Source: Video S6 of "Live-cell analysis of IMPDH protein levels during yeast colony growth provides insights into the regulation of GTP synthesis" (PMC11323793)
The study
The authors grow budding yeast (Saccharomyces cerevisiae) as a monolayer in a constant-flow microfluidic chamber and follow the level of Imd2, an isoform of IMP dehydrogenase (IMPDH), an enzyme of GTP synthesis, in living cells.

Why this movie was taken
It follows strain KES002 at 30°C in synthetic complete medium with 1.5 µg/mL mycophenolic acid (MPA), an IMPDH inhibitor, without added guanine. Imd2 is tagged with GFP at its own locus; Nhp6a-TagRFP-T labels nuclei, and the authors also use very bright RFP to flag likely dead cells. The single panel appears to overlay DIC with GFP (green) and RFP (orange-red); this colour key is inferred, not stated. Medium enters from the right and flows left. Single focal plane, 40× objective. Experiments were generally imaged every 30 min for 50 h; no clock or scale bar is visible in the supplied frames.

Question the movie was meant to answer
Does Imd2-GFP level change over time under MPA, does it depend on position in the field, and how do cells grow and move?

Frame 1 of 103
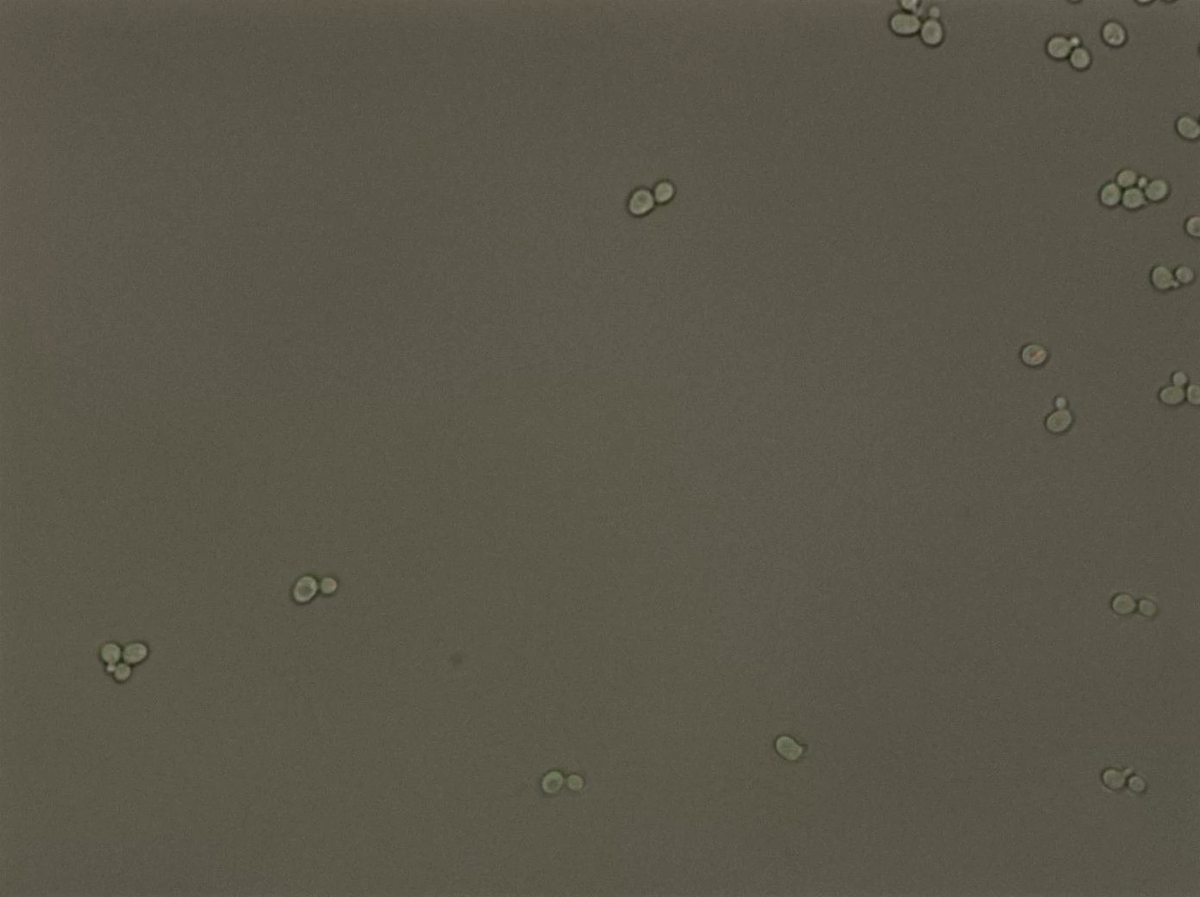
Budding yeast make GTP by a pathway whose committed step, IMP to XMP, is catalysed by IMP dehydrogenase. Mycophenolic acid (MPA) blocks this enzyme, and with no added guanine the cells have little to salvage, so they depend on the activity that remains. Earlier work showed that Imd2 resists MPA better than its relatives Imd3 and Imd4, and that *IMD2* senses GTP through its transcription start site (PMC3325174). When GTP is plentiful, RNA polymerase II starts upstream at G and the transcript is terminated early. When GTP falls, it starts downstream at A and makes productive mRNA. Imd2-GFP should therefore reflect both the shortage and the cell's answer to it, although some cells express *IMD2* independently of their GTP level (PMC13220337). The movie asks whether that answer lasts as founders grow into a crowded monolayer, where upstream cells can alter the medium reaching those downstream.

At present the founders are sparse, so neighbours should hardly affect each other's medium. Many are mother-bud pairs or small clusters, more of them toward the inlet, so they had entered the division cycle; one frame cannot show how fast they are dividing. Imd2-GFP is at most faint and hard to separate from the DIC image. One cell near the inlet has a distinct Nhp6a-TagRFP-T spot, probably its nucleus, not bright enough to call it dead.

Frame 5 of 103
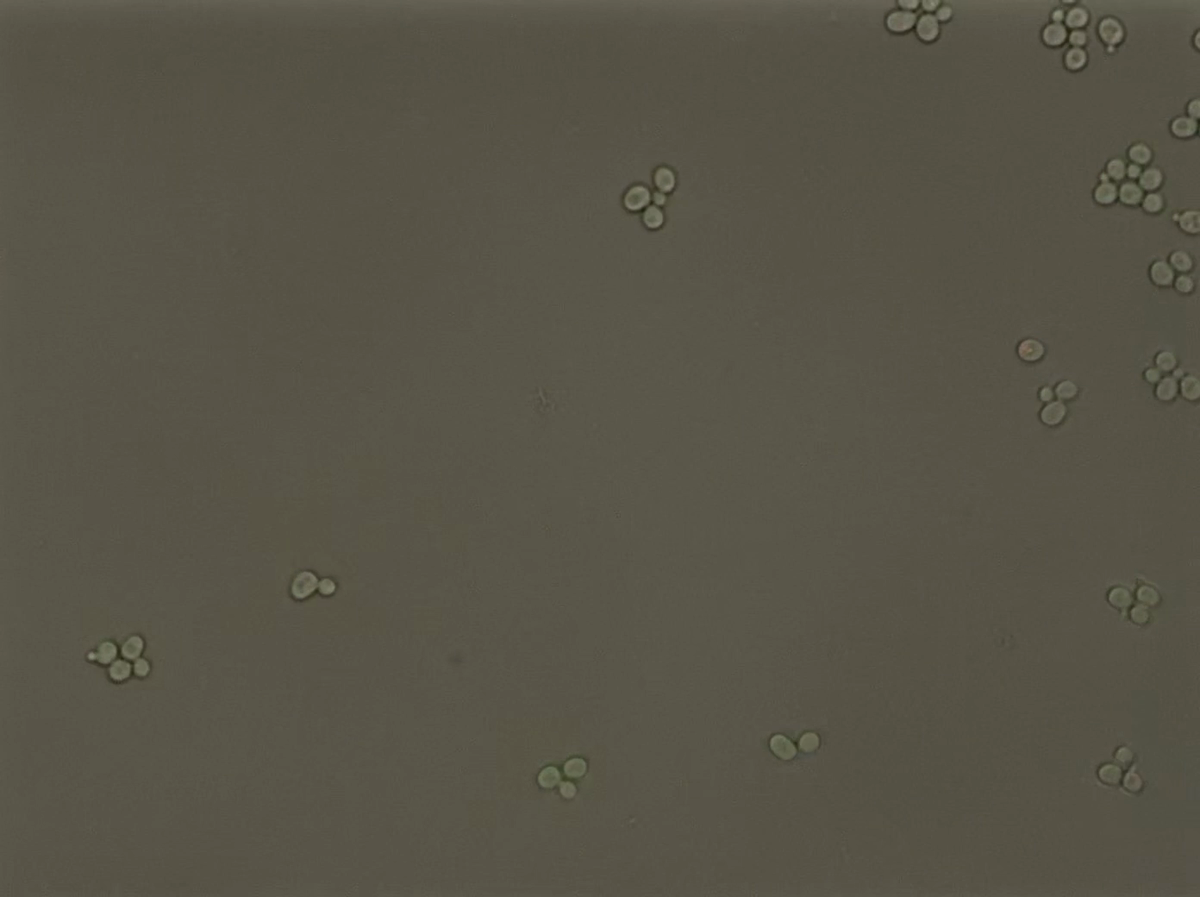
The founders keep dividing: most complete a bud and start another over these four intervals, about two hours at the usual 30 min spacing. Near the inlet, one mother's small bud nearly reaches full size before another bud appears at their junction, apparently on the mother. That fits the known yeast pattern in which a smaller daughter spends longer in G1 before budding. The cells must still have enough GTP for ribosome and RNA synthesis, either through residual IMPDH activity and MPA-resistant Imd2 already present, or because the drug has not yet taken full hold. Imd2-GFP shows no rise above its starting level, so a response to falling GTP is not yet evident.

The cell with strong Nhp6a-TagRFP-T never buds or visibly grows, and its signal now looks less like a compact nuclear spot. It may be arrested or dying. The most downstream cluster loses a cell in the last interval, probably carried off by flow, so counts there underestimate division.

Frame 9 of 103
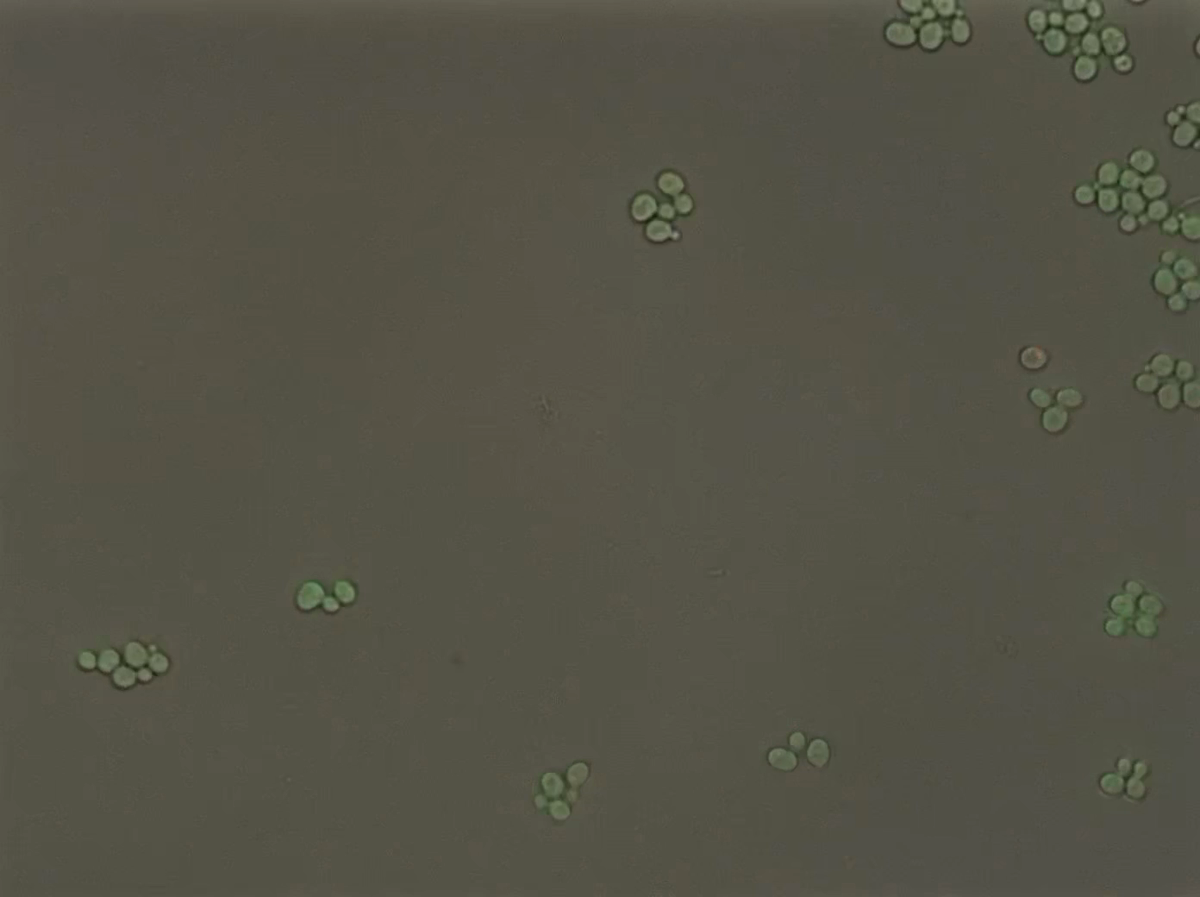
Most growing cells are now accumulating Imd2-GFP, the response expected if MPA has lowered their GTP enough to shift *IMD2* to its productive start site. The signal becomes visible by about frame 7 and strengthens through frame 9, filling cell bodies and larger buds. Such a gradual rise suits a lag for transcription, translation and GFP maturation, although the time of MPA addition is not shown. The cell with strong Nhp6a-TagRFP-T gains little or no GFP and still does not bud. That argues against a mere background change and supports its being inactive or dying.

Clusters near the inlet and the far-downstream mother and daughter all brighten, with cell-to-cell differences but no clear gradient along the flow. At this density, each cell is probably answering the drug on its own. Division continues: the downstream mother's bud nears full size while another emerges at their junction. New Imd2 may help sustain this growth, but residual activity of the other isoforms could also contribute.

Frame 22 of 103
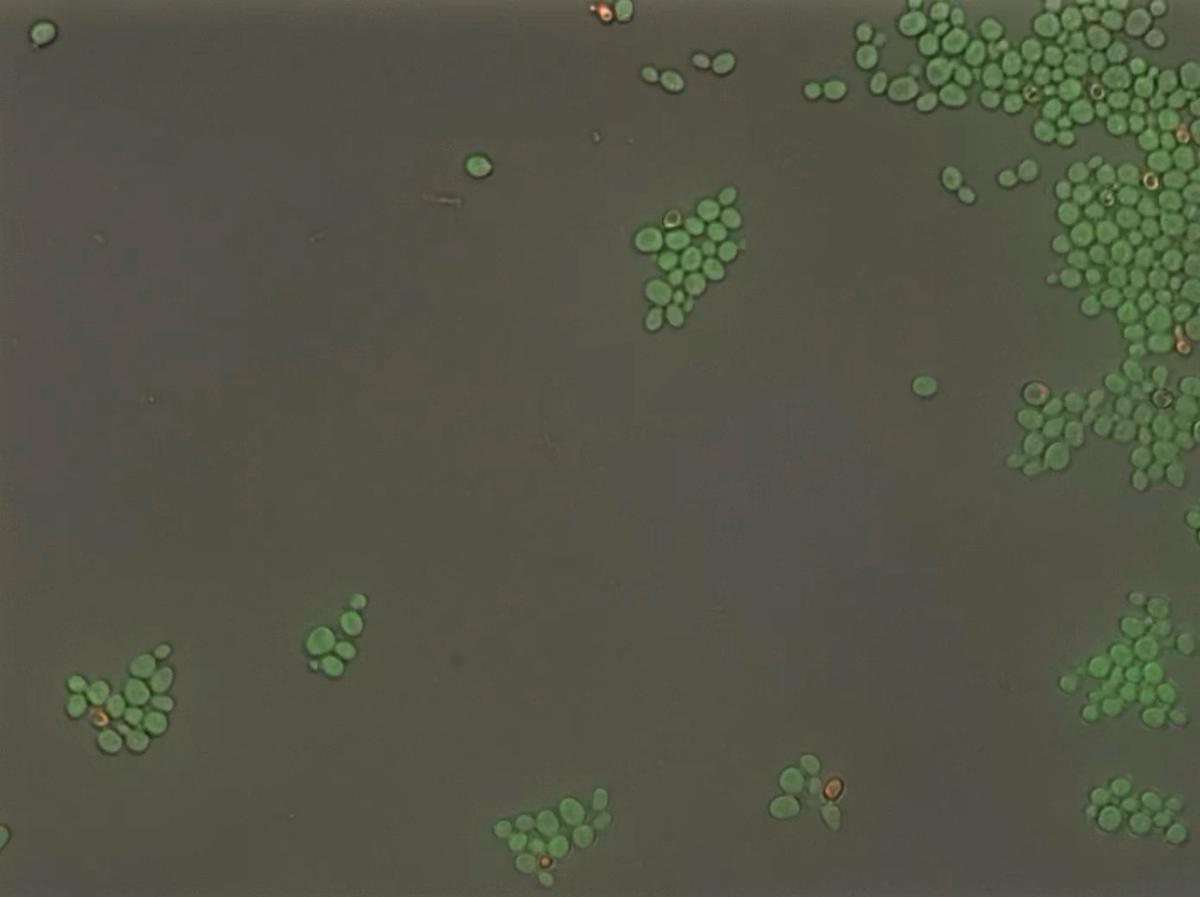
The cells are now sustaining a strong Imd2 response while they multiply. Over about 6.5 h at the usual interval, the colony midway along the flow goes from about 6 cells and buds to just over 20, almost two doublings. Growth alone would dilute old Imd2-GFP more than threefold, yet the cells brighten, so they must keep making it. In companion films without MPA, sparse cells stay at their starting level over the first 7 h or so. The early rise of sparse cells therefore depends on the drug, and GTP has probably stayed low enough to hold *IMD2* induced; the drug-resistant enzyme probably helps support division.

Proliferation is uneven: inlet clusters merge into sheets, while some downstream clusters add only a few cells. Flow could also be removing daughters there. Isolated GFP-positive cells settle in open areas, and one then buds. Imd2 differs between clusters, without a clear gradient along the flow.

Single cells within several clusters become strongly Nhp6a-TagRFP-T-positive, mostly from frame 15 onward, suggesting death beside healthy siblings. Drug stress probably contributes, since few such cells stand out at this stage in companion films without MPA. The original RFP-rich cell still lacks buds and clear Imd2 induction.

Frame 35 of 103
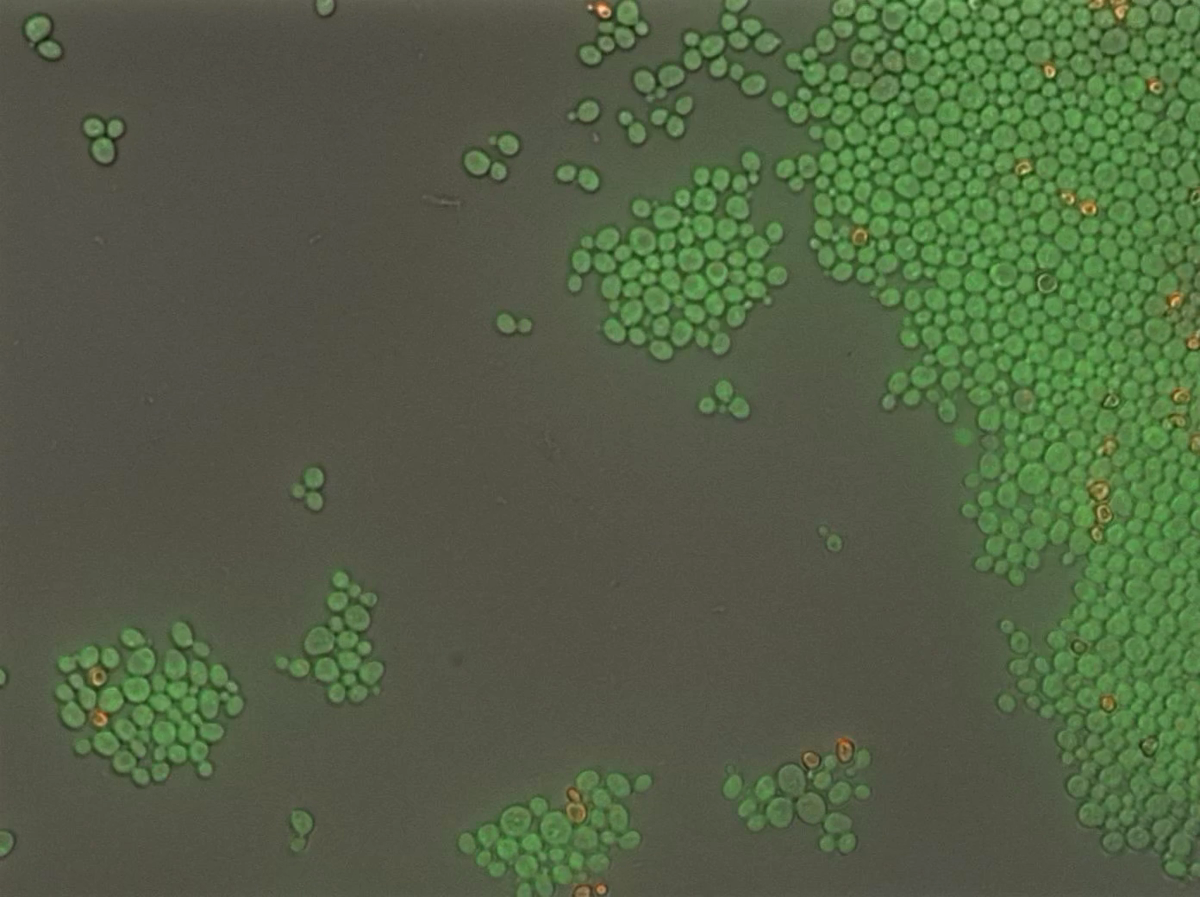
The growing yeast are now making a continuous monolayer while holding Imd2-GFP high, so GTP probably remains low enough to keep *IMD2* induced. The colony midway along the flow goes from just over 20 to about 60 cells in about 6.5 h, close to its earlier pace; such growth would dilute old Imd2 nearly threefold, so synthesis must continue.

Yeast cannot crawl: the inlet sheets merge and advance because budding cells push their neighbours. An inert RFP-bright cell at the front is carried along downstream and sideways. Isolated cells, including new settlers, bud into small groups.

Single cells and pairs look dimmer than crowded sheets, but the large far-downstream colony is also bright, arguing against a simple flow gradient. Stray light from neighbours may exaggerate the difference.

Several cells lose Imd2-GFP and become dark-rimmed before turning RFP-bright. Strong RFP may therefore mark a late stage of death, perhaps after protein leakage or cytoplasmic acidification, so it could undercount dying cells.

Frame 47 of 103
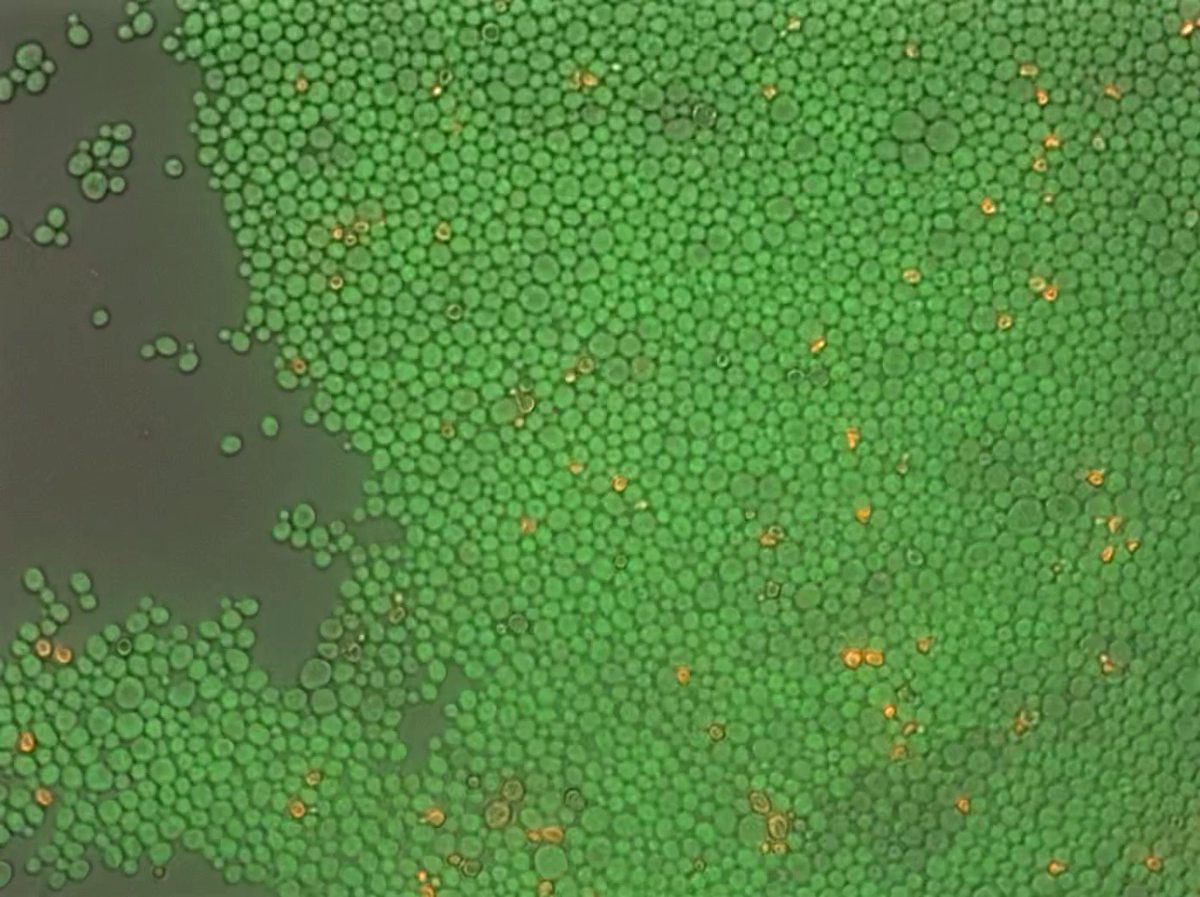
The yeast sheet is now spreading because cells keep dividing throughout it, not only at its rim. Dead RFP-bright cells, which cannot grow, act as passive tracers: those near the inlet hardly shift, a pair deeper in moves slowly, and the front sweeps past most of the field. Each dividing cell adds to the push, so the front absorbs the midway colony, then the lower clusters, and reaches the far-downstream one. In about the last hour and a half, cells right beside the inlet begin to edge upstream, so the sheet is starting to expand both ways. An isolated trio stands at about six or seven cells and buds after some 6 h, having shed at least two daughters, probably to the flow. Counting those, division under MPA has not clearly slowed from its earlier pace.

Imd2-GFP stays high in the sheet, which probably reflects continuing low GTP. The front and outlying cells look dimmer than the crowded middle, while some inlet-side areas are also dimmer, so position along the flow alone does not explain it; overlapping light may contribute. Some enlarged cells carry little GFP, perhaps from poor induction or declining health. Dead cells increase, but remain a small minority.

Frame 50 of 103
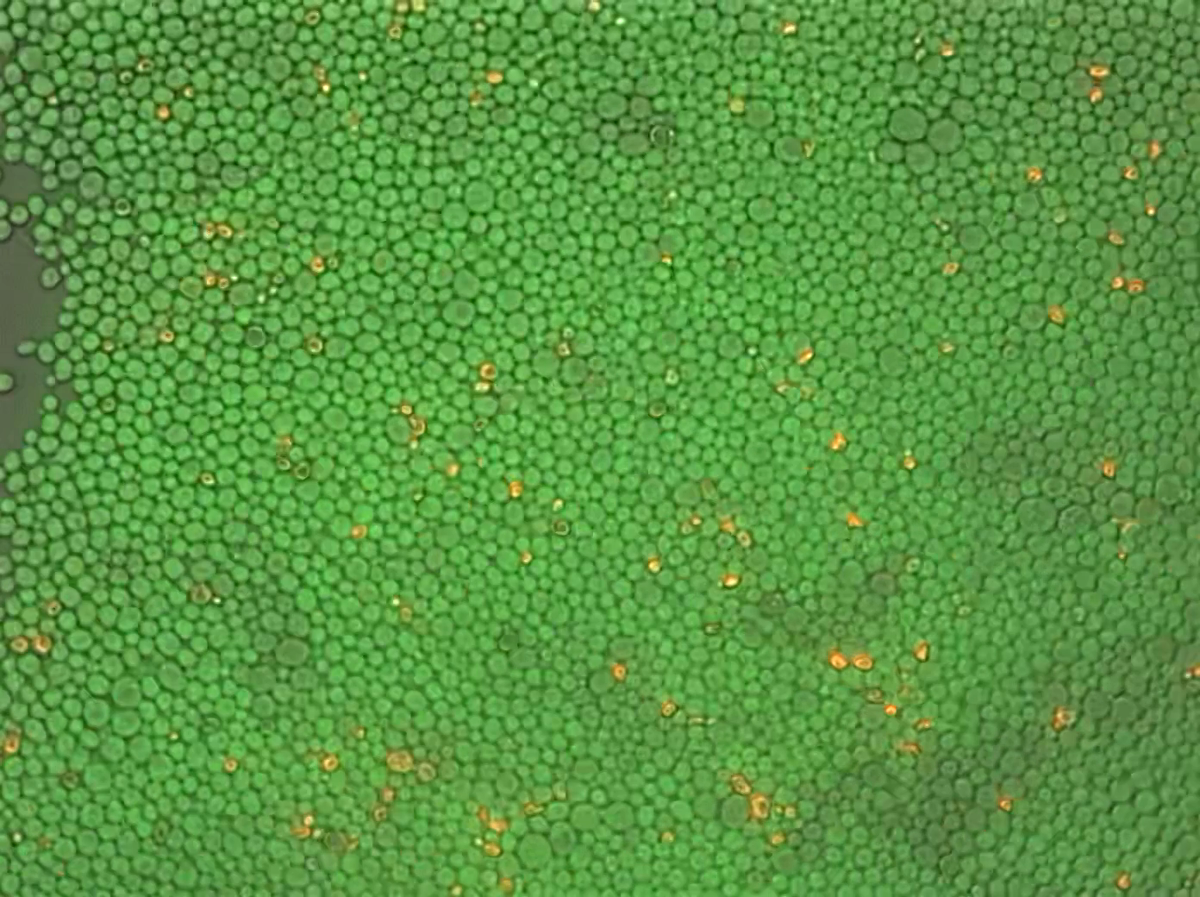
The yeast are filling the last open space by growth from within, and the sheet now clearly expands both ways along the flow. RFP-bright dead cells in the downstream half drift downstream, while those on the inlet side move steadily upstream against the medium; a group of oversized cells and a dead pair between them barely move. Crowding pressure from budding is thus relieved on both sides. The tracers separate along the flow by roughly a quarter to two fifths in about 1.5 h, so division remains brisk under MPA.

Imd2-GFP stays high despite this dilution, so synthesis continues. It is brightest midway and dimmer both at the front and near the inlet. Since inlet cells are also packed, crowding alone cannot explain the pattern; fresher medium there may matter, although uneven illumination and pooled light could contribute. Some dark-rimmed cells turn RFP-bright, supporting strong RFP as a late sign of death.

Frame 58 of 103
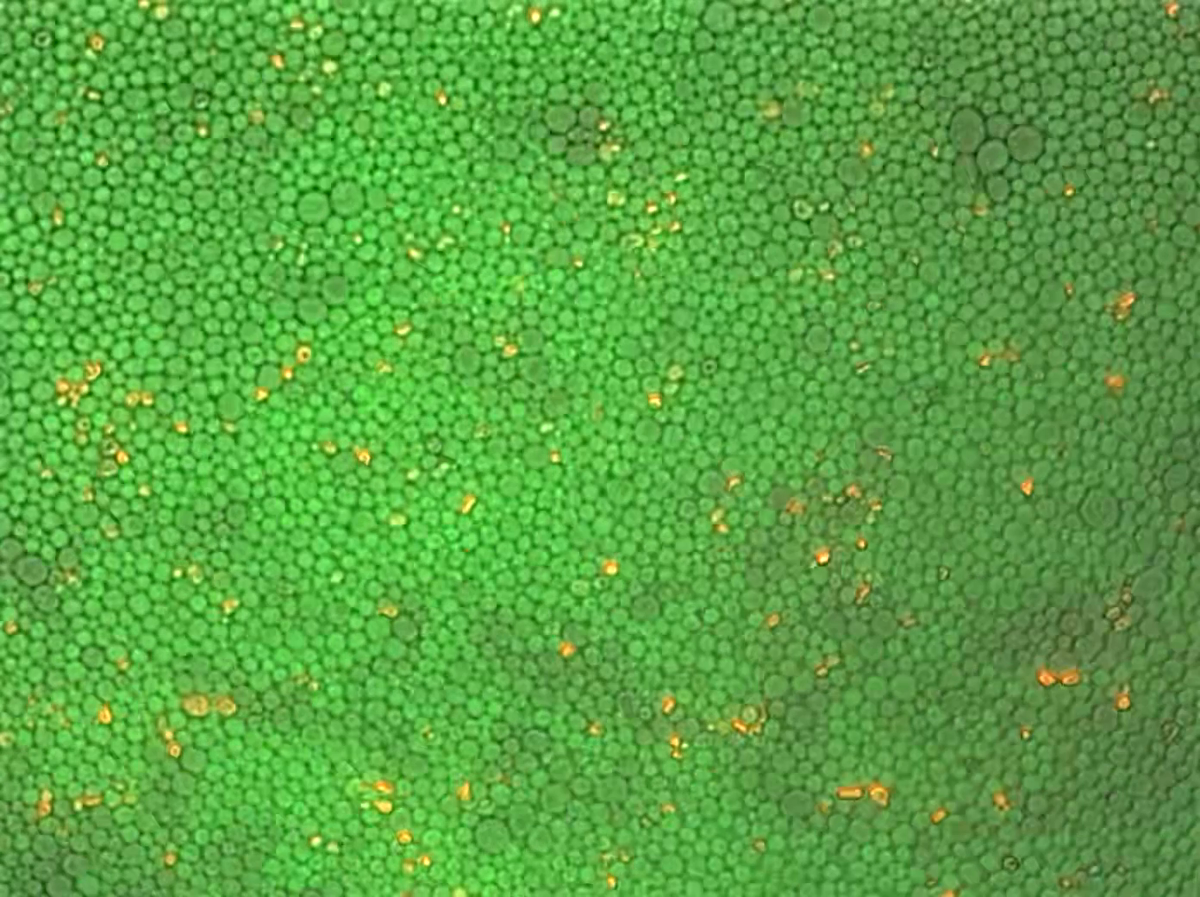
The yeast now divide throughout a confluent layer, and the crowded cells downstream raise Imd2 further. The last gap closes almost at once, yet growth goes on. RFP-bright dead cells on either side of the near-stationary middle are carried apart, and their separation along the flow roughly doubles in about 4 h. That is close to the earlier division pace, although oversized-cell groups near one edge of the field separate less.

Such growth would halve old Imd2-GFP, but cells midway and downstream brighten by about a third while those near the inlet stay dim. This is the clearest position dependence so far. Upstream cells may be depleting the medium, deepening GTP shortage downstream; uneven light or cell overlap could contribute.

Crowding can raise Imd2 without the drug: in a companion film without MPA, cells also brighten further after their sheet closes, most of all downstream, whereas guanine-fed cells do not. The rise seen here fits that guanine-sensitive response, with MPA adding to the shortage.

Oversized cells near the inlet remain Imd2-poor, and dead cells remain a minority.

